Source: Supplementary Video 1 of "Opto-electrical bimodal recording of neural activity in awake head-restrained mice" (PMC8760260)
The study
The authors chronically implant a gradient-index (GRIN) lens together with electrodes in the mouse brain, to image calcium signals and record electrical activity from the same deep area, hippocampal CA1, in awake head-fixed mice.

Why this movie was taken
It is the optical part of the second method, a GRIN lens plus a silicon probe with four shanks on a microdrive. A male C57Bl/6 mouse, about 4 months old at surgery, received a virus expressing the calcium sensor GCaMP6s (brighter when calcium rises) under a CaMKIIα regulatory element, to label CA1 neurons. Single greyscale panel, one-photon wide-field fluorescence through a 20x objective and the lens. In a matching still, the authors interpret dark areas near the lens edge as probe shanks; nothing is labelled here. Images were acquired at 20 frames per second; playback speed, scale and recording day are not given (the related figure is from day 32 after implantation, with the mouse over a running wheel).

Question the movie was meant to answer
Does fluorescence in the labelled cells change over time, and if so, where and how?

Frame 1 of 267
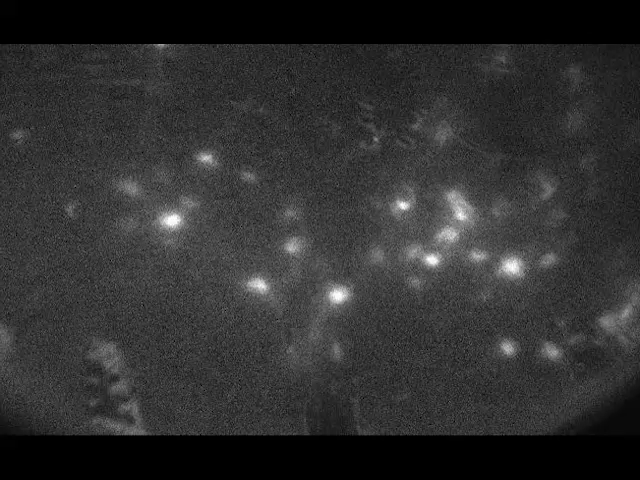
These are neurons of hippocampal CA1 in a living mouse, seen through a GRIN lens with a silicon probe alongside. CA1 is a major output stage of the hippocampus. Its pyramidal cells receive excitatory input from CA3 and entorhinal cortex and, in other work, fire sparsely, often in bursts tied to place or behaviour. Each spike opens voltage-gated calcium channels; calcium binds the calmodulin part of GCaMP6s and the sensor brightens, then fades over roughly a second or more as calcium is pumped out and the sensor unbinds. The CaMKIIα element favours excitatory cells, so most labelled cells are probably pyramidal. The movie asks which cells change their calcium, and whether they do so singly or together.

At this moment roughly two dozen cell-body-sized spots stand out from dim tissue, scattered singly and in one denser cluster. They differ widely in brightness, and a faint band running from one bright cell toward the lens edge may be a dendrite. A single frame cannot separate active cells from those that simply express more sensor or lie nearer focus, since wide-field light also collects out-of-focus glow. Silent labelled cells may be hidden, because GCaMP6s is dim at resting calcium. The dark notch at the lens edge is plausibly a probe shank.

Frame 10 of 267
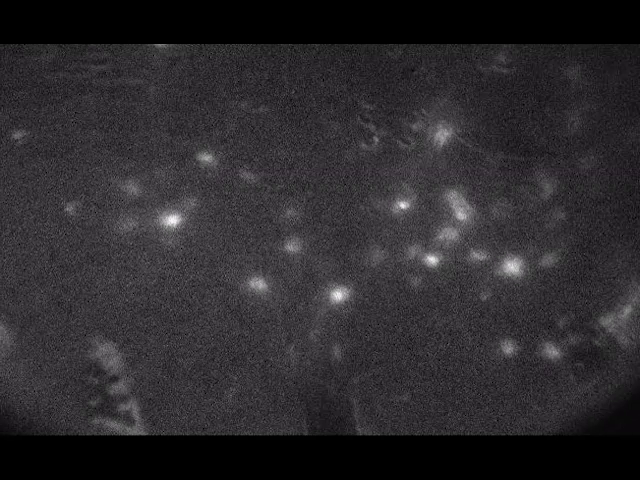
One neuron, at the far side of the field beyond the dense cluster, is raising its calcium while most of its neighbours are not. Its GCaMP6s signal climbs steadily from a faint blur to a clear cell body, against a general decline, so brighter excitation cannot explain it. Cell positions hold steady, which argues against movement. The likeliest cause is a burst of spikes letting calcium in faster than pumps remove it; the gradual climb fits accumulating spikes and the sensor's slow kinetics.

Many other cells dim, including several in the cluster and scattered ones on the opposite side, and the faint band beside one bright cell fades although that cell body stays bright. If the band is a dendrite, its high surface-to-volume ratio may clear calcium sooner, but it could equally be out-of-focus glow. Because the background also darkens, the shared decline may mix decaying calcium transients, falling neuropil signal and some bleaching or illumination change. It does not by itself show that these cells fell silent together.

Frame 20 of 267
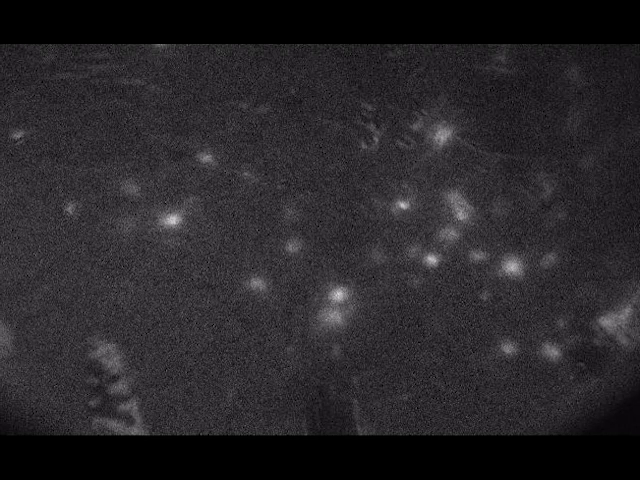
A previously undetected neuron has just begun a calcium transient beside the bright cell near the dark notch. Its cell body is absent until the last two frames, then appears already well above background. If frames kept the 20-per-second acquisition rate, that is about 0.1 second, within reach of GCaMP6s during a strong burst; skipped frames would make the true rise slower. This supports the idea that silent labelled cells lie hidden at resting calcium. The bright neighbour stays in place and does not brighten with it, so movement or brighter excitation is unlikely. The new cell's diffuse outline suggests it sits at another depth, where its glow could overlap its neighbour's.

The faint band noted earlier runs past this cell, but it glowed at frame 1 while the cell was dark and is nearly gone as the cell lights up. The band therefore fits a dendrite of the bright neighbour, or neuropil active with it, better than a process of the new cell. A broad patch at the lens edge brightened modestly near frame 16, about 0.2 second earlier. Most other cells keep dimming slowly along with the background, so these onsets are local, with no sign of synchronous activation.

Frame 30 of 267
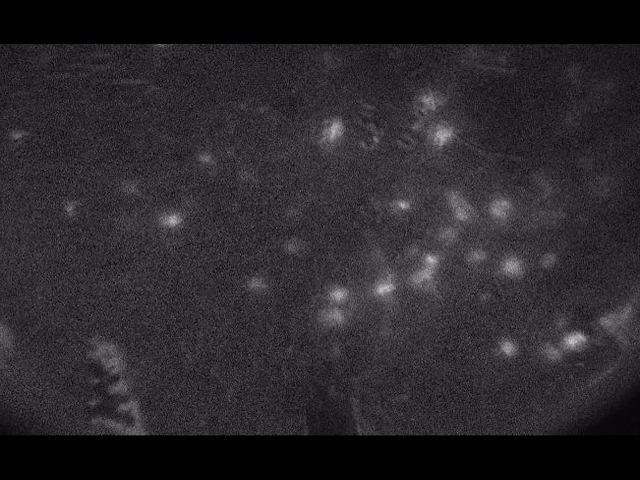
At least six neurons that were silent or barely visible have started calcium transients almost together, the first coordinated activity in this movie. They lie in and around the dense cluster, on the far side of the field and near the lens edge. All emerge within about two frames and keep brightening, and the far-side neuron from frame 10 climbs again with them. Most other established neighbours hold position and stay level or dim, which argues against a focus shift or brighter excitation. Scattered cells on the opposite side do not join.

A shared excitatory volley, perhaps from CA3, probably made this subset burst together. A sharp-wave ripple is one candidate, since ripples are reported to draw spikes from about 10–18% of CA1 pyramidal cells. Synchronous CA1 groups also form outside ripples recorded on the other side of the brain, locked to theta (PMC12517686), so only the electrical recording could decide. GCaMP6s is too slow to reveal firing order. Haze around the recruited cluster cells may be active processes or out-of-focus glow.

Two transients preceded this event. The cell near the notch peaked by about frame 22 and is already fading, and a compact, already visible cell near the lens edge stepped up at frame 22 and is also decaying.

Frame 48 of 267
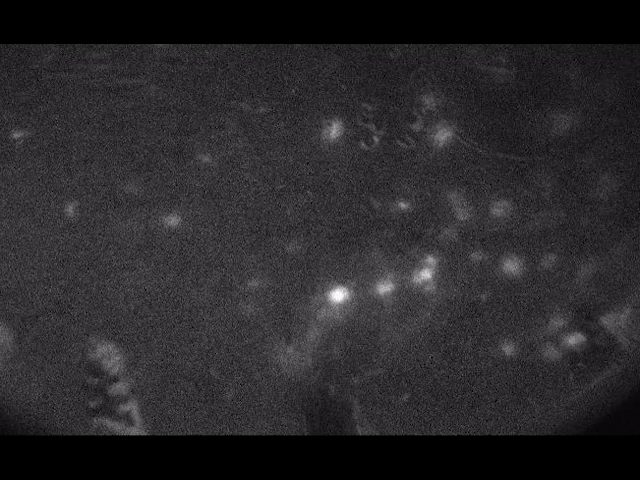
The cell beside the notch that has been visible from early on now fires strongly, becoming the brightest in the field. Its GCaMP6s signal barely changes at first, then climbs steeply from frame 45, most likely from a spike burst. A hazy band extending from it toward the notch, ending in a diffuse patch, brightens with it. This favours the first reading of the band as this cell's dendrite, perhaps filled with calcium by backpropagating spikes. The adjacent cell that fired at frame 20 did so without lighting the band. Out-of-focus neuropil or a deeper cell could still contribute.

Two cells between this one and the dense cluster rise again within a frame or two of it, with smaller steps, and a faint one near the lens edge joins, so this is a second, more restricted recruitment, probably through shared input. A broad, faint glow spreads over the sparser side of the field from about frame 42, just ahead of the somata, and may be neuropil or out-of-focus cells. Most other cells, including many from the earlier shared event, fade gradually as calcium is cleared and the sensor unbinds. Opposite trends in stationary neighbours argue against movement or brighter excitation.

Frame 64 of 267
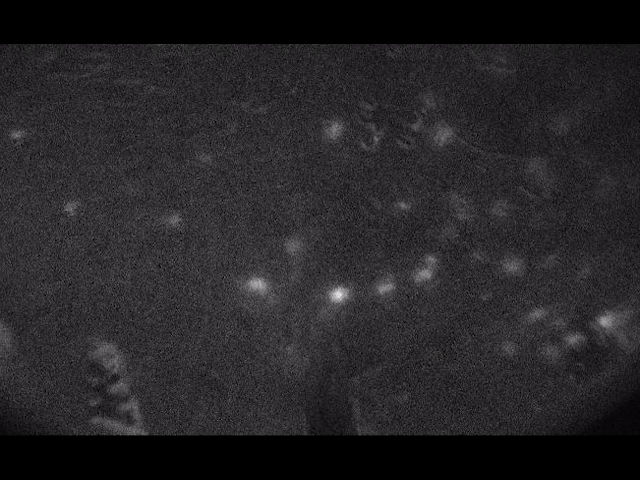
CA1 activity passes to new subsets of neurons in two separate steps. First, by about frame 59, a few cells near the lens edge and a more diffuse one deeper in the field start calcium transients. Then, between frames 61 and 64, two barely visible cells on the other side of the bright neuron by the notch brighten abruptly. Each step probably reflects spike bursts driven by input shared within that subset; at 20 frames per second they would be only about 0.25 second apart, but two steps do not establish a travelling wave.

The bright neuron is decaying, and its hazy band fades sooner than its cell body, as expected if a thin dendrite clears calcium faster. However, the patch at the band's end faintly rebrightens with the second group, along with a weak streak from one newly active cell. That weakens the earlier attribution of the patch to the bright neuron's dendrite; overlapping processes or neuropil now seem likelier.

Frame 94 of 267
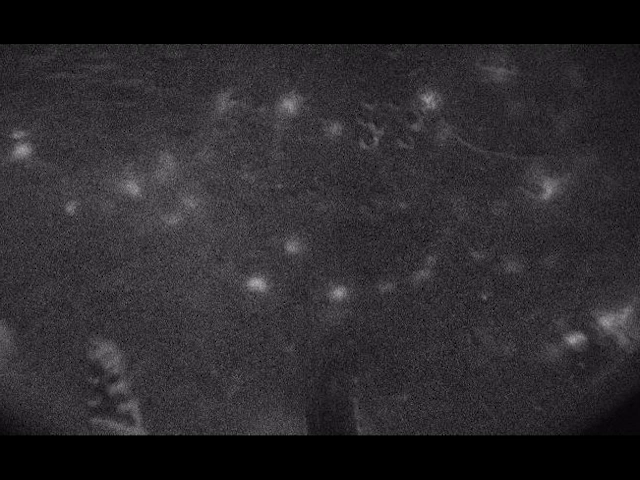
CA1 passes from the activity of one pair to a new, much wider recruitment. The two neurons beside the notch reach their brightest near frame 69 and then decay while their bodies stay visible to frame 94, about 1.25 seconds if frames kept the acquisition rate. The streak below one of them brightens along with both and is nearly gone by frame 79, as expected for a dendrite, though either cell could own it.

After a lull to about frame 83, roughly ten neurons start calcium transients by frame 94, spread from the far side to both lateral edges. They include a group on the side that sat out the frame 30 event. Some are clear by frame 89, others only afterward, so onsets are staggered over about half a second. This probably reflects a shared rise in excitatory drive rather than one brief volley, though GCaMP6s blurs timing. Haze rising around the newly active group may be neuropil or out-of-focus cells.

The group is mostly new, but it is not fully separate from earlier ones. A far-side cell and a lens-edge cell that joined at frame 30 fire again here. Most other neurons from the earlier events keep fading, so brighter excitation is unlikely.

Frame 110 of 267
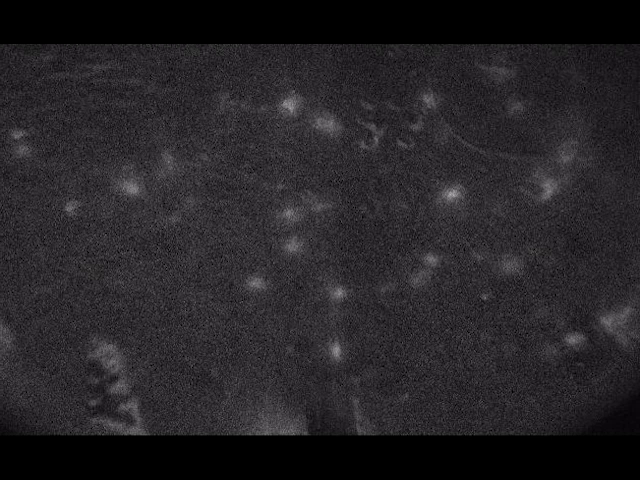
CA1 keeps recruiting new neurons one after another while the cells that led this episode begin to recover. A bright far-side neuron peaks near frames 97 to 99. By frame 102 its neighbour, a cell in mid-field and a diffuse one near the opposite lateral edge have risen. Another cell appears between there and mid-field by frame 105, and a compact one at the tip of the notch by frame 107; the former is still brightening at frame 110, when a smaller cell on its side joins.

Together with the earlier onsets this spans more than a second at the acquisition rate, so a single sharp-wave ripple is unlikely. Sustained or repeated excitatory drive, with each cell bursting at its own time, fits better. Activity shifts away from the leading group, but onsets are too scattered to show a travelling wave.

The haze around that group fades by about frame 105 while its brightest soma persists, consistent with neuropil or fine processes clearing calcium sooner, though lost out-of-focus glow would look similar.

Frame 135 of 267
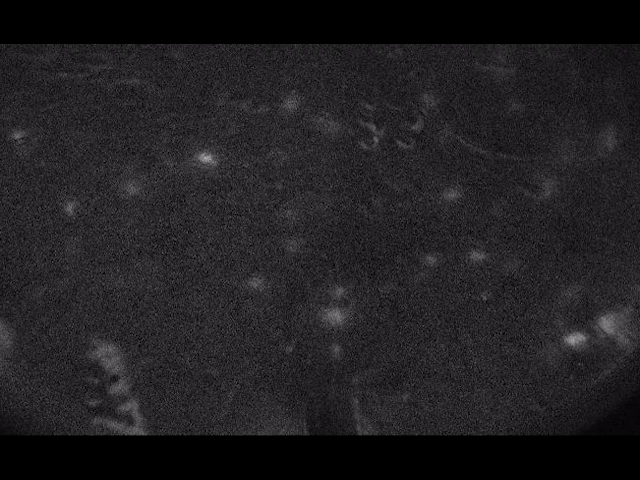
CA1's wide recruitment is dying down, and activity narrows to a few neurons bursting in small steps. Most cells from that episode fade steadily as calcium is cleared and GCaMP6s unbinds. Between frames 114 and 118, the diffuse cell just beyond the notch that fired at frame 20 fires again and becomes one of the brightest in the field. A distant cell on the side that sat out the frame 30 event, bright at frame 1 and since faded, begins to rise, and a broad patch by the opposite lens edge brightens. Shared input may link them, but their separation and differing rises could equally reflect coincidence.

The notch cell peaks near frame 120 and falls by half in about 14 frames, 0.7 second at the acquisition rate, while the distant one takes about 25. It faded almost as fast after frame 22, so quick decay seems to be a property of this signal, perhaps a shorter burst or faster clearance, rather than of this one event. Its broad halo suggests it lies out of focus. The band toward the notch stays dim, which again argues against its being this cell's process.

By frame 131, a still-visible neuron beside the edge patch brightens sharply again and a small cell toward mid-field joins it. Renewed firing from a partly decayed signal is likely, since fading neighbours rule out brighter excitation. Excitatory drive has probably weakened without ending.

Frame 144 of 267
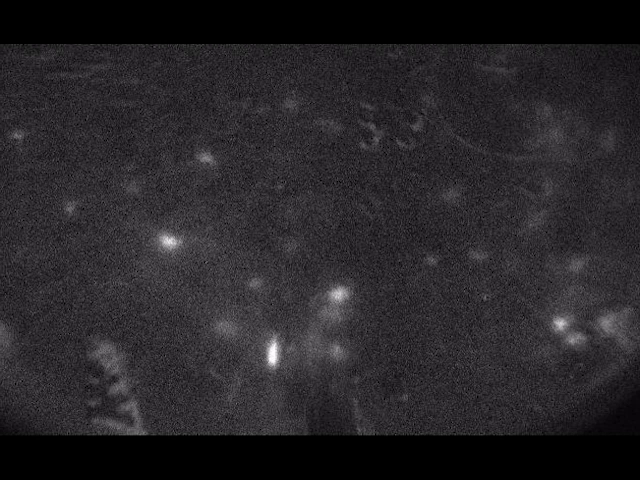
CA1 ends a short lull with a new, tightly timed recruitment of neurons. Until frame 139 the remaining signals only decay. By frame 141 two neurons that have not fired before in this movie emerge, one well out on the side away from the edge patch and an elongated one beside the notch, while haze appears near a distant edge. By frame 143 both are bright, and two more have joined: the neuron near the notch that dominated at frame 48, by now faint, and at least one cell beside the edge patch. A more diffuse cell follows by frame 144.

Onsets within about 0.25 second at the acquisition rate, in widely separated cells, suggest a shared excitatory volley. This resembles the frame 30 event, though with almost entirely different cells, so a sharp-wave ripple is again possible but untested here. The edge-patch neuron that re-fired near frame 131 fades as its neighbour brightens, which argues against a change in excitation.

The elongated signal may be a soma with its proximal dendrite, though off-axis lens distortion could stretch it. The hazy band running from the frame 48 neuron toward the notch reappears as that soma fires. This second pairing strengthens the reading of the band as its dendrite, although active neuropil and out-of-focus glow probably add to the haze.

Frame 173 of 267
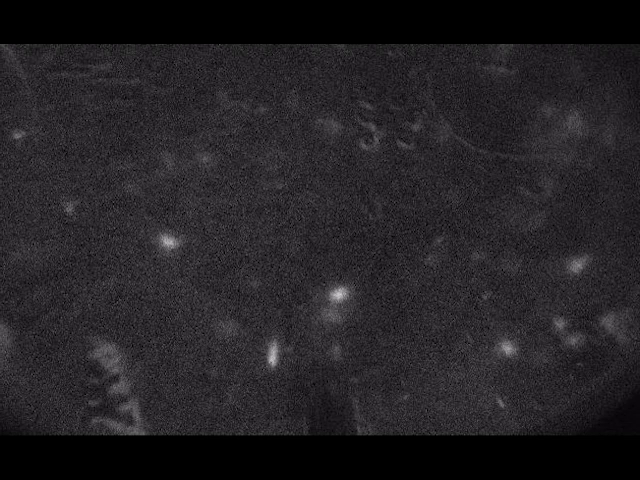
CA1's volley peaks and decays, then a smaller set of neurons takes over, mostly on the side of the edge patch. The outlying lateral cell, the elongated one and the bright neuron by the notch all peak near frame 149, then fade together but remain visible at frame 173. The first two take about 30 frames to fall by half, 1.5 seconds at the acquisition rate, and the bright neuron takes longer still, as expected for calcium removal and slow GCaMP6s unbinding. The hazy band between the bright neuron and the notch halves in about 11 frames and has largely cleared by frame 163. That is well before its soma, consistent with a thin process or neuropil losing calcium sooner.

By frame 168, with these cells still decaying, the compact neuron between the notch and the edge patch that was bright at frame 1 and fired at frame 22 reappears after fading from view. A faint one beyond it, near the patch, brightens too, both probably bursting. The diffuse neuron beside the bright cell, active at frames 20 and 118, also rises weakly while the bright soma dims. Its earlier transients barely changed the band, so it is unlikely to be the band's source. Shared input could link these rises, but so could coincidence.

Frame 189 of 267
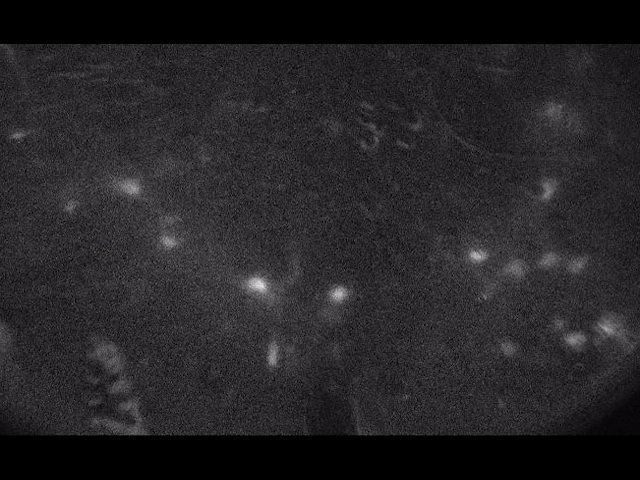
CA1 now launches one of its widest, most tightly timed recruitments, after a lull in which the earlier signals, including the cells that rose by frame 168, only decay. One neuron on the side away from the edge patch is barely detectable at frame 184. By frame 186 it is joined by a cell between mid-field and the notch and by at least two on the opposite side. By frame 189 about eight cells across both sides are bright or rising, including the edge patch and its neighbour. Many are repeat participants: the brightest belonged to the pair at frame 64, and others fired around frames 94 and 131. A rise over roughly 0.25 second at the acquisition rate suggests another shared excitatory volley, again compatible with a sharp-wave ripple but unproven. The cells from the frame 144 volley keep fading, which argues against brighter excitation.

A faint, broad glow appears around frames 178 to 181 and fades before the somata rise. It is confined mainly to the side away from the edge patch, and fixed bright structures do not brighten with it, so active neuropil or out-of-focus cells are likelier than illumination drift. A curved streak near the brightest neuron matches the one seen at frame 69. It lights this time while the soma of that cell's former partner stays dark, so it probably belongs to the brightest neuron or to neuropil rather than to the partner.

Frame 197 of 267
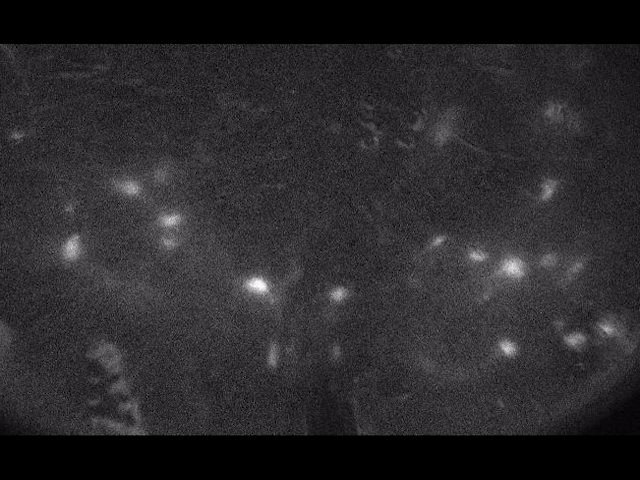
CA1's recruitment, which looked like one volley at frame 189, proves to continue in at least two further steps. By frame 192, on the side away from the edge patch, a neuron beside an already active one brightens strongly and a fainter neighbour joins; both then level off. By frame 196 a second step reaches both sides: a cell barely visible since frame 192 climbs steeply, while across the field two faint neurons brighten sharply and an elongated one emerges. Already active cells hold steady or dim, which argues against brighter excitation.

Onsets now span about 0.65 second at the acquisition rate, so a single sharp-wave ripple is less likely than I suggested. Repeated volleys, perhaps clustered ripples, or sustained drive with staggered bursting fit better.

Haze between the first group and the brightest neuron swells, then thins by frame 197 while the somata persist, again suggesting neuropil or fine processes. Faint bands appearing with the second step may be dendrites, though their owners are unclear.

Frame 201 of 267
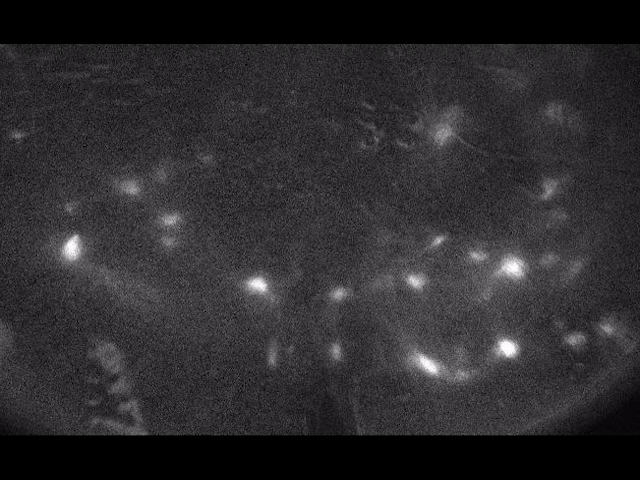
CA1 adds a third step to this recruitment, mostly on the edge-patch side. An elongated neuron undetected at frame 197 appears at frame 198 and is among the brightest by frame 201; a second cell, nearer mid-field, becomes distinct only at frame 200 and is bright one frame later. Two cells from the previous step, on opposite sides of the field, keep climbing, and a small one by the notch joins them. The far-side neuron that rose slowly at frame 10 is also climbing gradually again. Most earlier participants dim, so brighter excitation is unlikely. Onsets now span about 0.8 second at the acquisition rate, further favouring repeated volleys or sustained drive with staggered bursting.

A curved band between the elongated neuron and a still-rising rounder one is faintly visible at frame 197, before the elongated soma, then brightens with both. It is probably a dendrite, but either cell could own it, and a patch emerging along it may be another neuron. Across the field, haze beside the other climbing cell strengthens again with its soma, suggesting its process or nearby active neuropil.

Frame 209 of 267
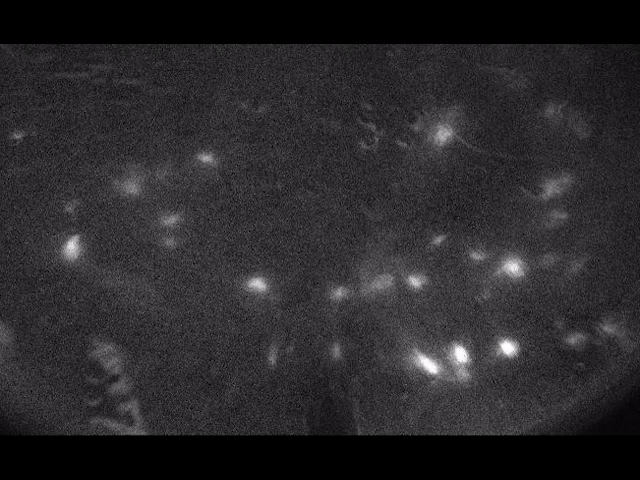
CA1 adds a fourth step to this recruitment, again widely spread but strongest beside the elongated neuron. There, a diffuse glow at frame 202 resolves by frame 204 into a soma that is among the brightest in the field by frames 205 to 206, most likely a strong spike burst. Over the same few frames, a broad, probably out-of-focus cell near mid-field, a small neuron across the field and fainter ones toward the far edge also rise. Most earlier participants hold or dim, so brighter excitation is unlikely. Onsets now span about a second at the acquisition rate, which keeps favouring repeated volleys or sustained drive.

The new soma supports the suspicion of another neuron near the curved band. The patch just below it began to brighten by frame 198 with the elongated neuron, several frames before this soma, so it is more likely a separate cell or part of the curved band than the new neuron's dendrite. The band's stretch toward the rounder neuron is largely gone by about frames 205 to 207, and the long haze beside the bright cell across the field thins, while both somata stay bright; fine processes probably clear calcium sooner.

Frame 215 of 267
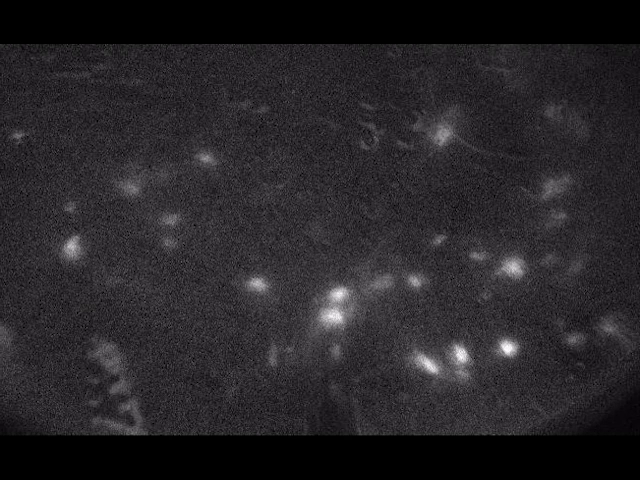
CA1's stepwise recruitment pauses, then resumes in just two adjacent neurons at the tip of the notch. Through frame 212 the active cells only hold or decay. At frame 213 the diffuse neuron that fired at frames 20 and 118, and weakly near 166, returns as a faint glow, and it is bright by frame 214. The compact cell beside it, which dominated at frame 48 and fired again at frame 143, follows within about a frame and brightens clearly by frame 215. The two fired separately in most earlier events, so their joint, steep rises suggest spike bursts driven this time by shared input, though coincidence is possible and GCaMP6s cannot establish which cell fired first. Glow from the diffuse cell may add to its neighbour's signal, but the neighbour's own compact soma brightens, and the oblique band that accompanies its firing starts to return, so it is active too.

The elongated neuron and most other participants keep dimming, which argues against brighter excitation and makes another field-wide volley unlikely. The haze beside the bright cell across the field nearly disappears while that soma persists, again consistent with faster clearance from fine processes. If the notch is a probe shank, this pair shows that neurons beside it can still generate repeated calcium transients.

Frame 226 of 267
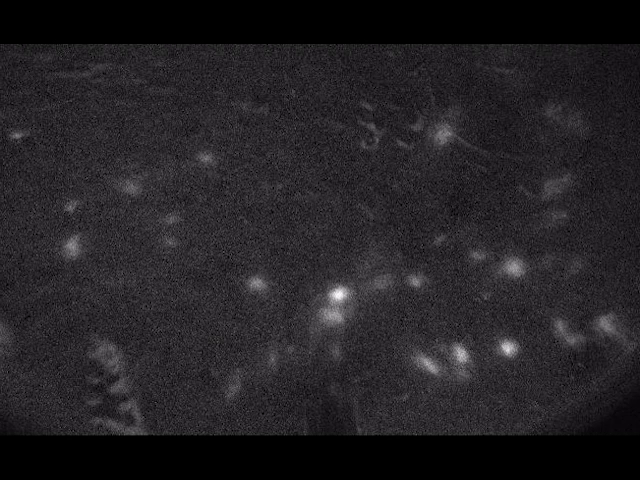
The small compact neuron at the notch tip keeps raising its calcium to become the brightest in the field by about frames 217 to 219. It then stays bright while its broader neighbour decays steadily, as it did after its earlier transients. Continued spiking or a stronger burst in the compact cell could explain this, though part of the neighbour's fall may be lost neuropil glow. The oblique band toward the notch brightens with the compact cell for the third time since frame 40 and halves in about nine frames while that soma holds, which makes this cell's dendrite, or neuropil active with it, the best reading.

The recruitment at frame 215 was not limited to this pair: by frame 217 an elongated signal appears to one side of the notch, and haze links it loosely to the pair. Both fade by frame 226. The signal may be another, out-of-focus neuron sharing their input; active processes or neuropil are alternatives.

CA1 otherwise only decays until about frame 224. Then, by frame 226, the edge patch and the inner edge cell that fired at frame 143 brighten together. The inner signal looks elongated because it merges with the still-glowing neighbour that re-fired at frame 131. Nearly all other neurons dim or hold, so brighter excitation is unlikely; a new local burst, probably from shared input, fits best.

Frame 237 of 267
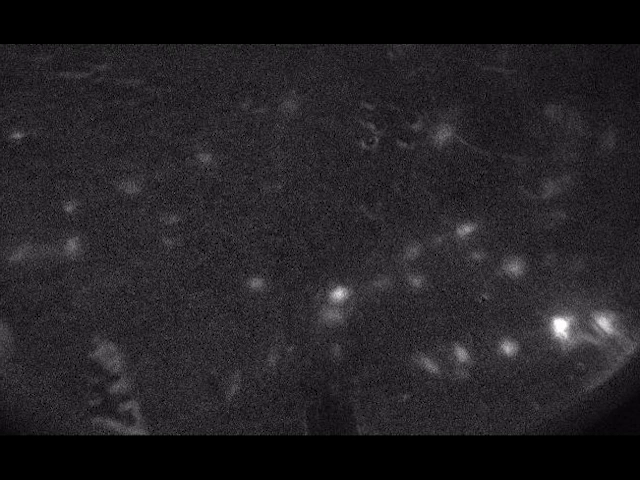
The local burst near the lens edge intensifies, and CA1 recruits further neurons in steps. The inner of the two edge signals sharpens into a compact soma that climbs steeply until about frame 231 and becomes by far the brightest in the field, probably through a sustained spike burst. It then sits at the top of the display range, so any further rise, or the start of its decay, is hidden. Its tail stays attached but lies over the neighbouring cell that re-fired at frame 131, so an adjoining cell is at least as likely as a dendrite. The edge patch holds until about frame 230, then brightens clearly, so it probably fired again in a second step; some of the inner cell's glow may add to its signal.

Toward mid-field, a neuron emerges at frame 228 and is bright by 231. A second appears by 233, with a faint streak between them that may be a process. At the same time an elongated patch rises near the opposite lateral edge. Shared drive could link these distant rises, but so could coincidence.

Glow along the nearby lens rim rises with the burst, so it may be scattered light rather than neuropil. The elongated neuron's group and the compact notch-tip cell keep fading, arguing against brighter excitation.

